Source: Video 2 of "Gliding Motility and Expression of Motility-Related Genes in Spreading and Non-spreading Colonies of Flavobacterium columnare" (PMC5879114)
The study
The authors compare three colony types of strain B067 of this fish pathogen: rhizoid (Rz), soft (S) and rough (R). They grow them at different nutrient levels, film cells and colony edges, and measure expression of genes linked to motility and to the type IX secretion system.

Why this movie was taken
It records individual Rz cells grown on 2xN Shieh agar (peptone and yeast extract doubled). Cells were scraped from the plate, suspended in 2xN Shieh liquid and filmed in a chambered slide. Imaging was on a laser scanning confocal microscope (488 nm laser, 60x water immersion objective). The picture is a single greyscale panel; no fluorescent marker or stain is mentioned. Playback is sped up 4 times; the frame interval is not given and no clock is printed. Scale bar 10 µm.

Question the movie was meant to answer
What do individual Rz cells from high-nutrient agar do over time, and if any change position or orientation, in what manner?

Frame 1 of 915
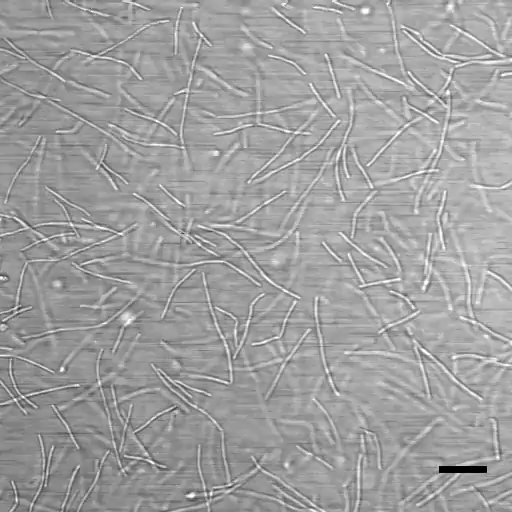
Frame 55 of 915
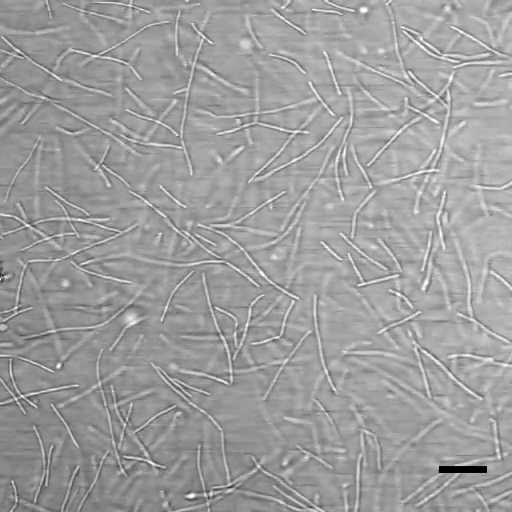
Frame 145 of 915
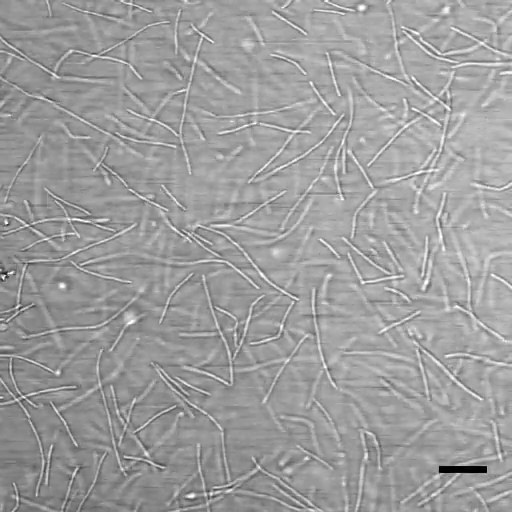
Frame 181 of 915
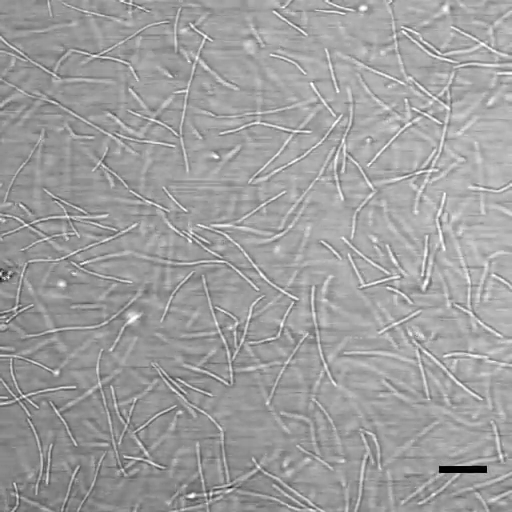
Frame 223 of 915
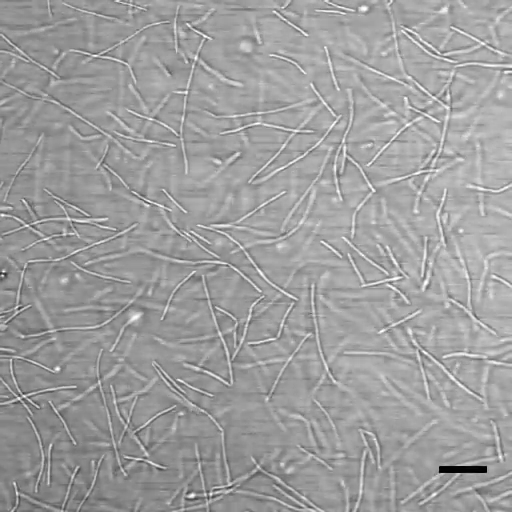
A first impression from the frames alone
A minority of high-nutrient rhizoid cells travel along their own axes while touching neighbours stay fixed. Seen: a few rods advance about 3-9 µm lengthwise, both tips together, in short one-way runs with pauses, while neighbours that touch or cross them keep their places. Directions differ between cells, so stage drift or uniform flow cannot explain it. Known: related flavobacteria glide when motor-driven adhesins grip glass. Inference: either only some cells have working, well-placed grips at a given time, or all motors run and most cells are stalled by static adhesion. Displacements of half to one body length are hard to get from slack tethers. The split between movers and non-movers in one field is not explained by nutrient level, which all cells share.

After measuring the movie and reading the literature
Crowded rod bacteria creep lengthwise, not sideways
In this film of a fish pathogen grown on rich food, 11 of 29 cells that could be followed reliably crept along their own length, usually back and forth, while the rest moved little; this looks like the weak gliding the paper already describes, though motor drive was not tested.

No test in these files can show that a motor drives the motion: there is no uncoupler, no mutant and no clock. What can be tested is how the cells move.

The lengthwise motion is real. I tracked rods as rigid curves with tip penalties; 37 of 72 passed numeric filters, and eye checks removed 8 whose markers slipped along static or partly covered rods. Of the remaining 29, 27 moved more along than across their axis, 11 ranged at least 1.5 µm along it, and none did so across. Static frames gave at most 0.48 µm, and an imposed shift was recovered. The field hardly drifts. Of the four named cells, one is confirmed by tracking, two by eye only, and for the rod in the left group I found no clear run.

Two parts of the original description fail. Runs are mostly not one-way: 9 of the 11 movers reverse. And the claim that touching neighbours stay put is not established: in one measurable pair the slide came after contact, and in the other both cells moved. The claim of a minority survives, 11 of 29, for reliably trackable cells only.

Weak intermittent gliding is the best explanation, at about 0.7. It fits the sideways locking, pauses and pivoting, and the lengthwise bias recurs in sparse low-nutrient Video 1, 12 of 18 cells. Measurements against it are real: step persistence is significant at only one of three block sizes, the exponent barely beats a selection-matched random walk (1.42 against 1.29, p=0.045), and the median over all 37 tracks is 0.98. Passive lengthwise diffusion of sideways-held rods therefore stays at about 0.2. Cell 110, travelling one way with open space beside it, is the best single case against diffusion. Videos 4 and 6 show almost no movers, but they are under agar and test only the tracker.

Why the other 18 cells move little is unknown. Mobility rank persists between halves (rho 0.73), yet 5 of 28 cells are mobile in one half only; idle motors and local adhesion both fit. In F. johnsoniae, adhesins run on cells that do not move and an uncoupler stops gliding.

The paper already reports straight gliding with pivoting in this movie, moderate movement at high nutrient, and motile beside non-motile cells in microrhizoids. Its four figures plot no single-cell motion. What is added is a count, an anisotropy and frequent reversals, in one field.

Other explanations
(1) Passive lengthwise diffusion of rods held sideways by neighbours, matrix or surface: about 0.2. For: 9/11 movers reverse, persistence is weak or absent at two of three block sizes, 37-cell exponent 0.98. Against: cell 110 goes about 4 µm one way with 0.22 µm lateral range and in-plane open space beside it; 67 and the right-edge rod pivot between runs; sparse Video 1 shows the anisotropy.
(2) Drift, common flow or growth: about 0.03. Drift small, directions varied, lengths stable.
(3) Tracker slip: explains the 8 rejected tracks, about 0.05 for the 11 retained, which were checked by eye.
Separate question, why some cells move little: broken or idle motors versus local adhesion. Cells keep their rank between halves (rho 0.73, n=28) but 5/28 are mobile in only one half. Both readings fit; I cannot tell.

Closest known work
Nearest: PMC5879114 (source, passages read by keyword): same movie, straight gliding with pivoting and moderate movement; what is left is counts, the axial/lateral ratio and the reversals. PMC9870892 (opened by keyword): in F. johnsoniae SprB moves on cells that do not translocate, and stops and restarts; other species, adhesin level. PMC8986121 (opened by keyword): F. johnsoniae glides at 1.7 µm/s and CCCP stops it reversibly; the uncoupler test missing here. PMC12239597 (opened by keyword): GldJ and motor direction, long runs with sudden turns. PMC4094633 (abstract opening only): morphotypes of strain B067.

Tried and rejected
Drift (small). First count of 19/37 movers withdrawn after the eye check. First exponent comparison (1.39 against unselected Brownian 1.10) withdrawn because choosing far-moving cells inflates the exponent; replaced by a selection-matched null. Cell 79's track jumps near the end and was cut at block 46, leaving 2.0 µm instead of 4.4. Automated tracks for two named cells failed, so those are tip readings by eye. Neighbour-contact rules gave too few pairs. No speed in µm/s: frame interval unknown. Videos 3, 5, 7, 8, 9 not opened.

